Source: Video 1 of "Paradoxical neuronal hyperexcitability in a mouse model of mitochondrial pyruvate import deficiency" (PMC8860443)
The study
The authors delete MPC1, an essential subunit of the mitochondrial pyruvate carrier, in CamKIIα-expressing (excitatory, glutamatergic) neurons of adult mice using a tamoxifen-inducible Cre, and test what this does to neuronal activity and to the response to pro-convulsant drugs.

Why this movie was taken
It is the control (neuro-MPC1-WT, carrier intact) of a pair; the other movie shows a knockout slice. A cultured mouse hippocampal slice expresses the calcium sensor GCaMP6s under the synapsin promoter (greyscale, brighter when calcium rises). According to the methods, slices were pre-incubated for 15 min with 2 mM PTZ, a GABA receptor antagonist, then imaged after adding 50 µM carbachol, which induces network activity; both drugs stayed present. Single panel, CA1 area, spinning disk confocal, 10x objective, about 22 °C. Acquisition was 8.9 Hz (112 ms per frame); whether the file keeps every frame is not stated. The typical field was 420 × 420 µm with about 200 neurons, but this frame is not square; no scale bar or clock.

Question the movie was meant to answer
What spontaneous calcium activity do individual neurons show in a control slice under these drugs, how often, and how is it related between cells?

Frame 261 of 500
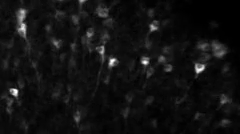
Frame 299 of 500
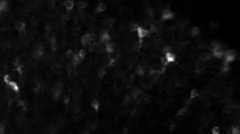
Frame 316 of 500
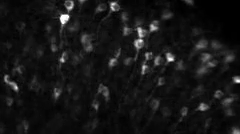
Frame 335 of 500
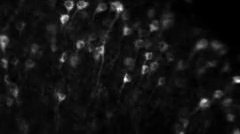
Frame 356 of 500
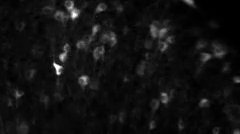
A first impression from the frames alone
A process lights up before the soma it appears to join. Seen: between frames 299 and 300 a slanted process becomes clear while the soma at its inner end is dim. At 314-316 the process is still lit and that soma is now bright. The notes describe the reverse order at the end of bursts (dendrite lost first) and no process-first onset. Known: thin dendrites can generate local calcium spikes, and their high surface-to-volume ratio speeds their calcium signal. Inference: this could be a local dendritic event preceding the somatic burst, a separate spindle-shaped neuron, or a passing neurite from another cell.

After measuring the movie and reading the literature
Probably a neighbouring cell, not a leading dendrite
A small spindle-shaped structure brightens about five movie frames before the nerve cell body beside it, but its shape does not light up in any of that cell body's four clear bursts, so it most likely belongs to another cell.

What cannot be tested comes first: no cell fill or higher magnification exists, so physical continuity between the structure and the soma is unknown. What can be tested is whether they share a calcium signal.

The order reported by the first reader is real, in one event. The slanted structure switches on across frames 299-301, half-rise at 299.6; the soma beside it follows at 304.8. There is no splice. The soma was not silent beforehand but finishing an earlier burst.

The link to the soma fails. The soma has four clear bursts with one footprint, at frames 255, 284, 305 and 435. The structure's template is absent in 4 of 4. Two of these, 255 and 284, are clean tests on a dark structure; at 305 it was already lit, and at 435 an overlapping cell was decaying. Dark during the soma's other bursts was the first reader's own criterion for refutation. The same approach does detect a true dendrite: the soma's downward process, on the opposite side, steps up in 4 of 4 bursts, and its template recurs in 3 of 3. True dendrites lead their somata by 0-0.4 frames, not 5.2.

Some measurements point the other way. The structure's lower end brightens with the soma in 3 of 4 bursts, but it lies 1.6 pixels from the soma's edge and the light spread there is no greater than in other directions. The tip gains a little at 305, which I cannot explain, and at 435, when another cell lights beside it; it gains nothing beyond noise at 255 and 284. The two decay together, as do 29% of 45 contemporaneous events.

The structure is compact, ends before the soma and just past its tip, and a cell at nearly the same place is active later, at 401 and 462. I read it as a separate neighbouring or overlapping neuron (85%), less likely a crossing neurite (10%). That it is a cell body is inference.

Leads by near neighbours are not above shuffle: 189 of 1168 onsets here, 292 of 1115 in the knockout movie. The knockout movie's nine population events match the nine columns of Figure 3E, implying about 0.56 s per file frame. If this movie was exported alike, the lead is nearly three seconds, long for a dendritic spike (inference).

The paper's imaging passages and Figure 3 treat somata only. False transients from overlapping sources are already described in PMC8815790. Nothing general is new.

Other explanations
(a) Passing or obliquely crossing neurite of another cell: about 10%. For: slanted, forked outline at 300-303. Against: no extension beyond the tip and none past the soma in the step map. It leads to the same conclusion about the soma: not its dendrite.
(b) Local dendritic event leading its own soma's burst: about 4%. For: adjacency, order, shared decay, small tip step at 305. Against: template absent in 4 of 4 soma bursts (2 clean); signal gap before the soma; lead of 5.2 frames against 0-0.4 in true pairs; the soma's recurring dendrite is on the other side.
(c) Compression, splice or motion artefact: about 1%. Against: rise over three frames, no simultaneous downward steps, signal lasting about 20 frames.
(d) The structure's cell excites the soma synaptically: compatible with the best reading, untestable from one pair; neighbour leads are not above shuffle.

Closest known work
Nearest: PMC8815790 (opened at passages): neighbouring cells, axons and dendrites put false transients into a neuron's trace, recognised because their spatial profile does not match the neuron. Same criterion and kind of conclusion; differs in being a software paper on other recordings. Nothing general is left as new: only this one instance in this movie.
PMC6974354 (opened at passages): GCaMP6s in soma, trunk and tuft of V1 layer 5 neurons; branch-specific events were under 3% of transients, and overlapping dendrites of other neurons are mentioned. Differs in cell type, in vivo setting and compartment.
PMC5823956 (search abstract only): contamination from neuropil and other cells.
PMC12483510 (search abstract only): dendritic plateau potentials in CA1 place-field formation; a different event.

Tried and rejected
Done: frame-by-frame traces, seed correlation maps, step footprints of local events, template regression with null and positive control, light-spread profile by direction, true soma-dendrite pairs, onset shuffle, splice check. Rejected: shared decay as proof of one cell (common in the field). Frame-difference correlation of soma and structure is weak (0.14-0.15) but not zero. The event at 222 was not counted as this soma: its footprint is shifted (r 0.57-0.68). Control pair (19,64) failed (difference correlation 0.07) and was dropped, perhaps because another neurite shares that ROI; the other three had modest zero-lag correlations of 0.28-0.55. The sharp onset at 401 coincides with a file discontinuity and is used only as evidence of location, not timing. Not possible: cell fill, higher magnification, a second example of this structure.

